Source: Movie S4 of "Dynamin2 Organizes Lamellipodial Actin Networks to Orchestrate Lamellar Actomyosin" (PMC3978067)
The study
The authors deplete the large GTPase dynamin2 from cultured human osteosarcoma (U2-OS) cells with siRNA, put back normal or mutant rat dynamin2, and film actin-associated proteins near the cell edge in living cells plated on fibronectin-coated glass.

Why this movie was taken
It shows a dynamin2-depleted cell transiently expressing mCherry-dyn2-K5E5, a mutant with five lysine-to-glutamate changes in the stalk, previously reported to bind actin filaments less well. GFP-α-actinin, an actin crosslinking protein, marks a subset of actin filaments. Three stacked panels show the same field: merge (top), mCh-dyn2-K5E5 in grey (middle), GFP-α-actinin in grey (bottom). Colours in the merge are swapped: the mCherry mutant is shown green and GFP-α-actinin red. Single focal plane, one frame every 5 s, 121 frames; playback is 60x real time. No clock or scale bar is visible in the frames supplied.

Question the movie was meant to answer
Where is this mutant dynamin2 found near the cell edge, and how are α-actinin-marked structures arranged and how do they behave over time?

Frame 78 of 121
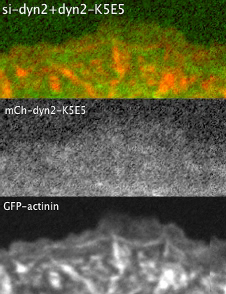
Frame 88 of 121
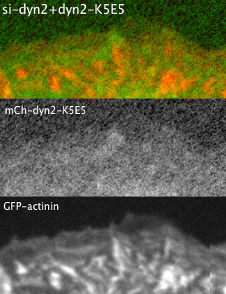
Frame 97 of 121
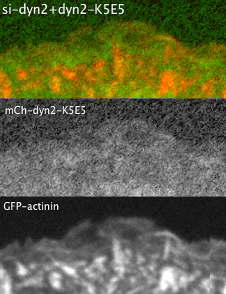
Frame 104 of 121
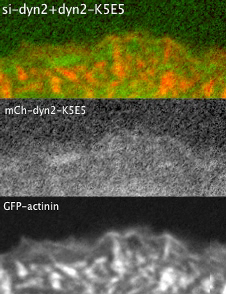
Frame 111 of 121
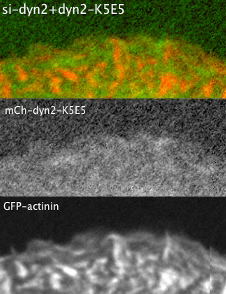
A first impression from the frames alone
Mutant dyn2 gathers at radial-bundle tips shortly before membrane protrudes there. Seen: mutant brightens at the central strand's tip around frame 73, and a lobe rises there by frames 76-78. It gathers there again at frames 86-90, before the lobe of frames 93-97. At the long fibre it brightens by frames 107-110, before the point of about frame 114 and the knob of frame 121. In the former triangular lobe the order was reversed, with protrusion first and mutant later. The notes judge each event separately and settle on lagging or variable recruitment. Inference: there may be two modes, a pool at presumed adhesion-anchored tips that precedes protrusion and a pool between tips that follows it. K5E5 might then still mark, or help prime, sites of re-protrusion through partners rather than direct filament binding. Only three events in one cell support this, and the second also follows a local collapse, so folded membrane is a rival.

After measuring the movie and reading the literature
Mutant dynamin pools when the edge pulls back
In one cell the mutant dynamin often brightens behind the cell edge while the edge is pulled back and before it next pushes out, at places with and without actin bundles, which fits material piling up there better than a mark for the next protrusion, though cell thickness was not measured.

What cannot be settled comes first. The movie has no volume or membrane marker, no adhesion marker and one cell, so neither thickening nor priming can be tested directly.

The first reader saw an actin-binding-defective dynamin2 mutant brighten at the tips of two actinin-rich bundles just before membrane protruded there. Two of the three events hold, both at one central strand: tip contrast 35-44 at frames 70-74 and 30-54 at frames 84-93, against -20 to +23 at random edge sites. The first spot appears as the edge creeps back, and its lobe starts to the side. The second grows while an earlier lobe collapses. In the third, the pool is a streak centred 8-10 pixels beside the long fibre, and reaches it one frame after the spike.

The tip rule does not hold up over the margin. Mutant peaks (z>1) precede 3 of 5 tip protrusions and 18 of 34 elsewhere, against 24-43% by chance. A stricter cut favours tips, 3 of 5 against 7 of 34, on very few events. The correlation lead is 0.48 at the central tip, 0.27 and not significant at the long fibre, and 0.44-0.65 at two stretches of plain edge, though weak at others. Actinin mostly leads similarly.

The firmest relation is with position: the mutant is bright when the edge is withdrawn (r -0.54 over the margin). Twenty-nine of 45 peaks followed a retraction. In single comparison movies, wild-type and S61D dynamin2 peak 5-15 s after outward motion, while dPRD, which also fails to reach the edge, shares the K5E5 order. So K5E5 behaves like dynamin without edge targeting, in one cell per construct.

Local thickening after retraction is the best reading, about 70%. Against it, 16 of 45 peaks had no clear prior retraction, event 2 and the streak brighten without actinin, a lead survives regression on actinin and position at the central tip and at right plain edge, and dPRD shows no lead in the outermost band.

The source paper already reports transient K5E5 enrichment behind the edge in this movie, as with dPRD, and attributes it to cytoplasmic volume. Its figures with K5E5 (2, 5, S3) do not plot timing. The nearest other paper opened, PMC8942371, finds Rac1-GTP high 20-30 s before protrusion, a similar phase for a different kind of signal. What remains is a timing detail in one cell.

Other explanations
1. Recruitment of K5E5 to bundle tips that primes protrusion. For: two clear central-tip spots; strong prior peaks (z>1.5) at 3 of 5 tip onsets against 7 of 34 elsewhere. Against: at z>1 the counts are alike (3 of 5, 18 of 34); equal or larger leads at some plain edge; event-1 lobe starts beside the spot; event 3 is off the fibre before its spike. About 6%.

2. Folded or ruffled membrane after lobe collapse. For: event 2 rises during a collapse; the event-3 streak is narrow and oblique. Cannot be told from volume without a membrane marker; counted inside the 70%.

3. Adhesion-linked or endocytic pool. For: K5E5 forms slow ventral puncta (Fig S3C; S5 stills). Against: these pools are several pixels wide and transient. About 9%.

4. Bleed-through or display artefact. For: GFP rises with event 1. Against: the event-3 streak has almost no GFP excess. About 3%.

5. Chance, from three events chosen by eye in an oscillating edge. About 12% as the whole account. At z>1, 18 of 34 non-tip onsets against 33% by chance argues some timing link exists.

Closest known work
Nearest: PMC3978067 (source, opened). Same movie, same transient enrichment behind the edge, same suggested cause. What is left as new is only the timing against edge motion, in one cell.

PMC8942371 (opened, passages): Rac1-GTP is high about 20-30 s before protrusion starts and lowest at peak velocity, tested by optogenetics. Similar phase, but an activity probe, not intensity of a mutant dynamin.

PMC4766498 (opened, passages): Rho GTPase activities in induced protrusion and retraction; no dynamin in the passages read.

PMC5730206 (search opening only): IQGAP1 prefers retracting areas; different protein. PMC12752515 (search opening only): Rap2 at retracting lamellipodial ruffles; different protein.

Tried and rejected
Duplicate frames and bleaching: none that matters. Edge detection failed at frame 42 (left) and frame 82 (lobe partly lost); repaired by median filtering and checked with other thresholds and depths. The 0-5 px band in dPRD shows no lead. A DoG of about 31, as at the central spots, is only about the 75th percentile of random windows, so those spots are not rare; the event-3 spot (41-49) is around the 90th-95th or above. My first statement that several tip protrusions lack a prior peak rested on traces read by eye; the count is 2 of 5 at z>1, one of them event 2 at z 0.9. S6 (actinin without mutant) was viewed but not measured. No chance level was computed for the retraction count.

